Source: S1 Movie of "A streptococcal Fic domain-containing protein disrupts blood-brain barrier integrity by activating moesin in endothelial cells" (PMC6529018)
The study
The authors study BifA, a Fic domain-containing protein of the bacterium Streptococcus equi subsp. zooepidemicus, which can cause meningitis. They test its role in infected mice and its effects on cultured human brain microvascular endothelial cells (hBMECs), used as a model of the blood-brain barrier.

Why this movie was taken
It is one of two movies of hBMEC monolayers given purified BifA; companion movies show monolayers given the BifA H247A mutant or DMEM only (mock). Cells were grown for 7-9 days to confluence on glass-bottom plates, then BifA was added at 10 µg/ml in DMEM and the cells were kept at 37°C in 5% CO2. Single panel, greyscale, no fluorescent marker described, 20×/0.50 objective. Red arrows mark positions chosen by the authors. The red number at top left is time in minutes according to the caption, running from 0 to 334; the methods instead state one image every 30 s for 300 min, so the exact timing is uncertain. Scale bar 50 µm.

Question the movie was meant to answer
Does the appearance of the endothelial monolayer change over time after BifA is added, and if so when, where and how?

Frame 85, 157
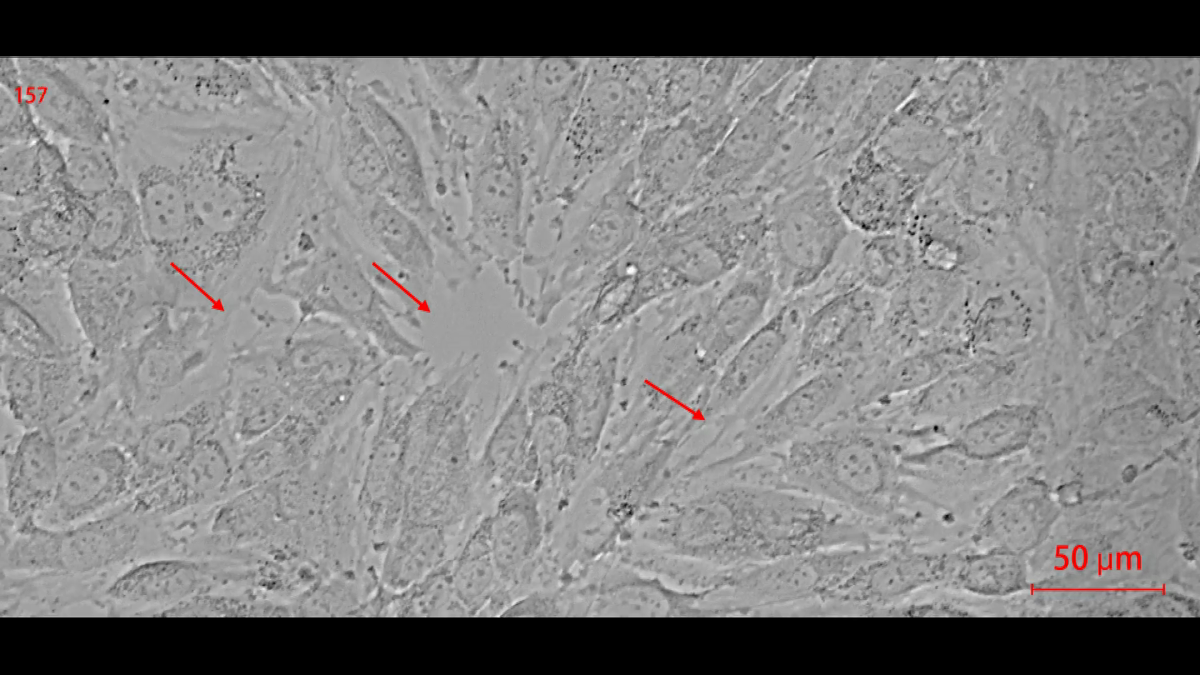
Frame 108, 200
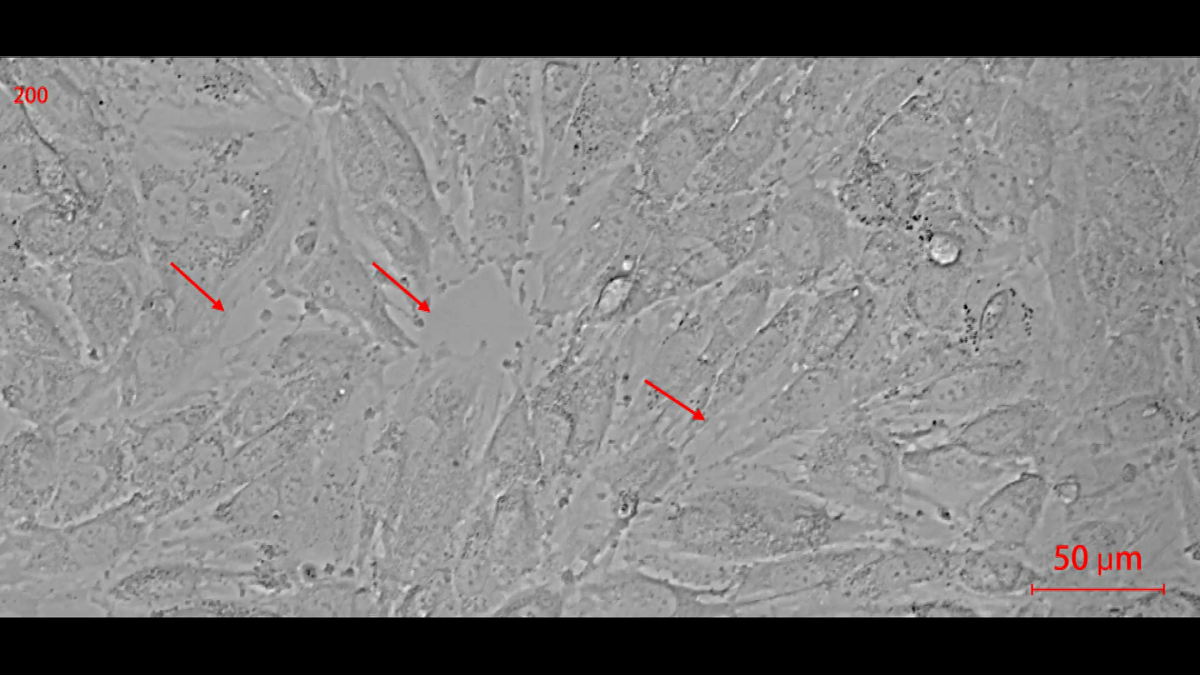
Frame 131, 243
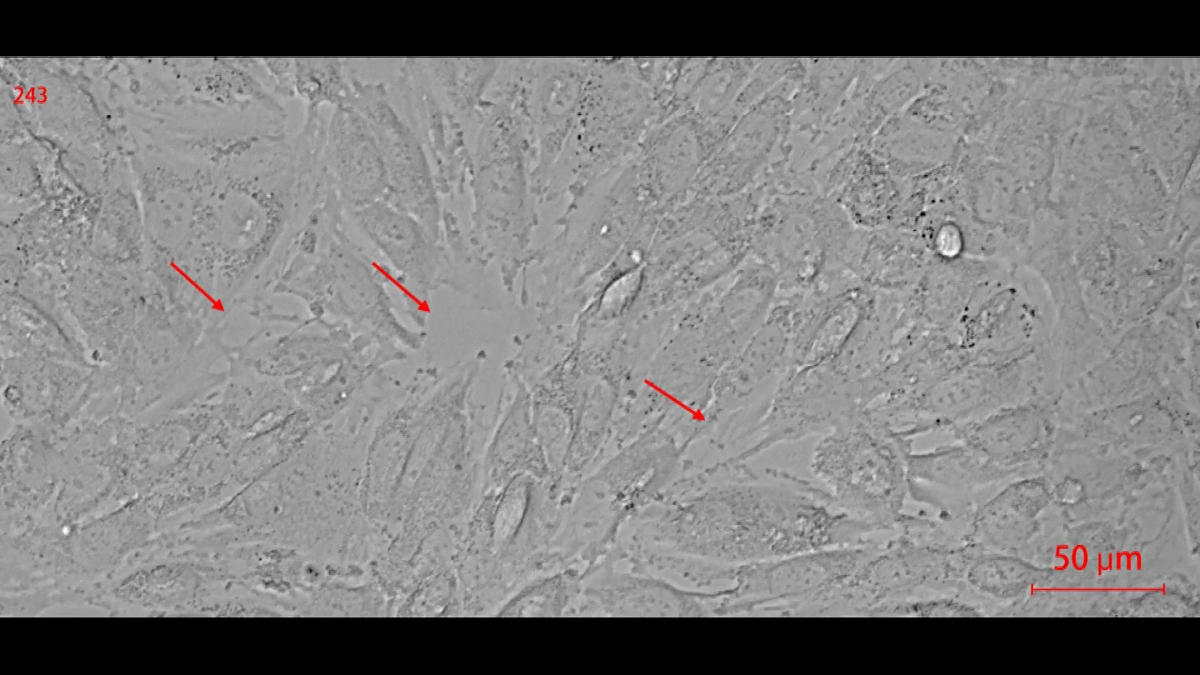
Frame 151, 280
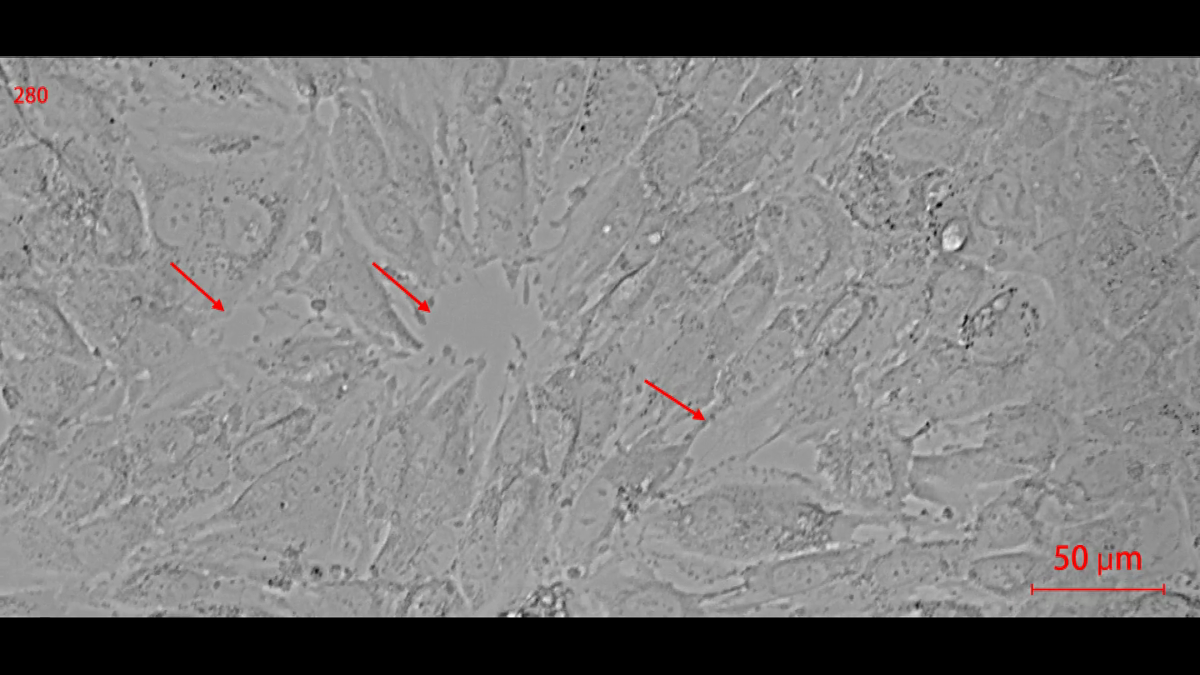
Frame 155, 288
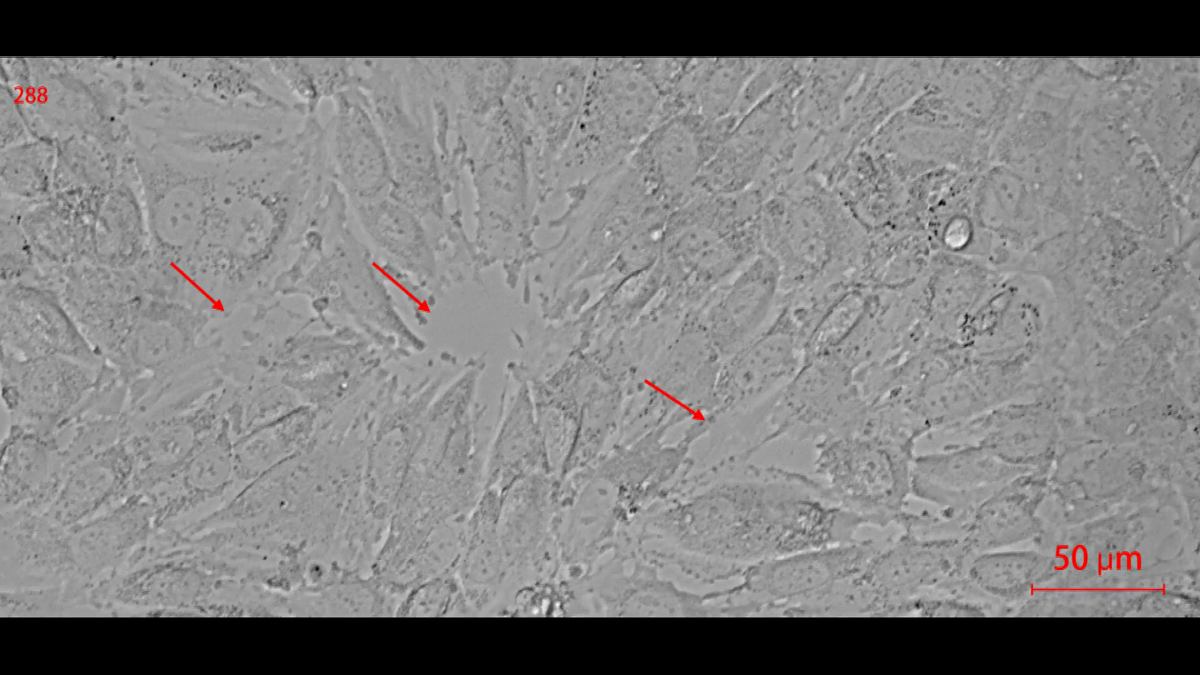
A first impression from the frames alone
Cells at the opening protrude repeatedly from different sides but never keep the ground gained. Seen: short flaps from below after about clock 189, a curled thick lip at the left at about 209-222, and a thin textured sheet from above at about 233-250 that retreats by about 256. Known: endothelial lamellipodia normally close small gaps, with Rac1 supporting recovery. Inference: protrusion starts, so actin assembly is not blocked outright; anchoring the new sheet to substrate or neighbours may be what fails. A Fic enzyme acting on adhesion or Rho-family signalling could do this, but no molecule is visible.

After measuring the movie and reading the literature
Cells push into the gap without closing it
At one hole in a layer of brain blood-vessel cells given a bacterial protein, the edge cells pushed in about nine times; at least five pushes pulled back, one seemed to stay, and the hole did not close before the movie ended.

The decisive test is missing: no control movie holds a gap of the same size, and nothing labels actin, adhesion or Rac/Rho. What follows describes one opening and does not establish a cause.

Cells around that opening keep pushing into it. I counted nine events between frames 87 and 180, by eye and unblinded: five withdrew, one apparently stayed, three are unresolved. The first reader's three events are among the five: lower flaps and a thin sheet at 98-113, a thick left tongue at 113-124, and a faint upper sheet at 125-139. In drift-corrected kymographs the lower front moves inwards by roughly 12 um and loses about half within 12 frames; the left tongue moves in by about 10 um and disappears. No duplicate frames or focus change explains them.

That ground is never kept is too strong. The field slides about 6 um to the right between frames 80 and 180, mimicking advance on the left and retreat on the right. After correction, the upper-left rim still appears to hold several micrometres, though this is least reliable after frame 160. The opening does not close, but the two area methods disagree about the end: about 900 um2 by one, with no closing trend, and 639 um2 by the other, which could be the start of closure.

The second BifA movie has a smaller, persistent gap with small rim lips, not counted. Its automatic area overlaps values that the same detector gives in controls, so it is weak support. The two H247A movies show one field at two crops, with no comparable gap. One mock movie develops a late gap-like area beside a blebbing cell, not clearly closed by the end.

The paper outlines this gap only to 180 min, just before these events, and I found no description of rim protrusions. It reports higher GTP-RhoA and GTP-Rac1, although its model shows only RhoA. Continued protrusion alongside contraction would fit that pair; this is inference. The nearest work, PMC4320108, shows that endothelial cells continually extend and withdraw lamellipodia and fill small gaps with them; toxin-induced tunnels also close this way. What is left as new is one larger gap that stays open despite an active rim.

The best reading is ordinary protrusion-withdrawal cycling in rough balance. A BifA-specific failure of anchoring is possible but untested.

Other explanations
(a) BifA specifically prevents new lamellae from anchoring (first reader): about 12%. For: 5 of 9 events withdraw; the curled, thick left lip at 115-121 looks lifted or folded. Against: 1 of 9 appears kept; withdrawal is normal at endothelial edges; mock S6 also has a late gap-like area not clearly closed. Adhesion untested.
(b) Slow closure cut off by the end of the movie, or slowed by medium and imaging stress: about 15%. For: late upper and left advances after about frame 158; the second detector falls from 834 to 639 um2 between frames 161 and 177; blebbing cells in mock. Against: the radial contour shows no closing (880-910 um2 at 176-180).
(c) Focus, drift or compression artefact: about 3%. Drift explains much of the steady left and right shift, but not multidirectional transient flaps with dark leading rims.

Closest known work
Nearest: PMC4320108 (opened, passages). Confluent HUVEC continually form and withdraw local lamellipodia; thrombin lowers protrusion frequency and opens small gaps that lamellipodia then fill. Same: cycling lamellipodia at endothelial gaps. Differs, and all that is left as new: one larger gap after a bacterial Fic protein stays open although its rim still protrudes.
PMC5490010 (opened, passages): toxin-induced transcellular tunnels closed by lamellipodia-like waves, with an ezrin/myosin II cable limiting widening. Same: bacterial factor, ERM link, membrane waves. Differs: tunnels through single cells with RhoA inhibited, and they close.
Abstract openings only: PMC8942371, PMC7380942, PMC4254100; PMC7815704, PMC12454053, on protrusion cycles, Rac1 in recovery, and intermittent lamellipodia or gap cycling.

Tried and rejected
The low-variance area trace and the radial contour both misread thin smooth lamellae as gap, so contour peaks at frames 100-110, 126-140 and 157-160 were not treated as enlargement. Steady left advance and right retreat in uncorrected kymographs were rejected as largely drift. The automatic gap detector was not specific in controls: it gives areas up to 288 um2 in mock S6, 257 in S4 and 208 in S5, overlapping the S2 gap (220-337), and inspected hits looked like smooth cytoplasm; the S6 gap-like area was found by eye. So the S2 area alone does not separate BifA from controls; only the large gap of the main movie (632-892 um2 from frame 81) does. Treating S3 and S4 as two H247A replicates was rejected.

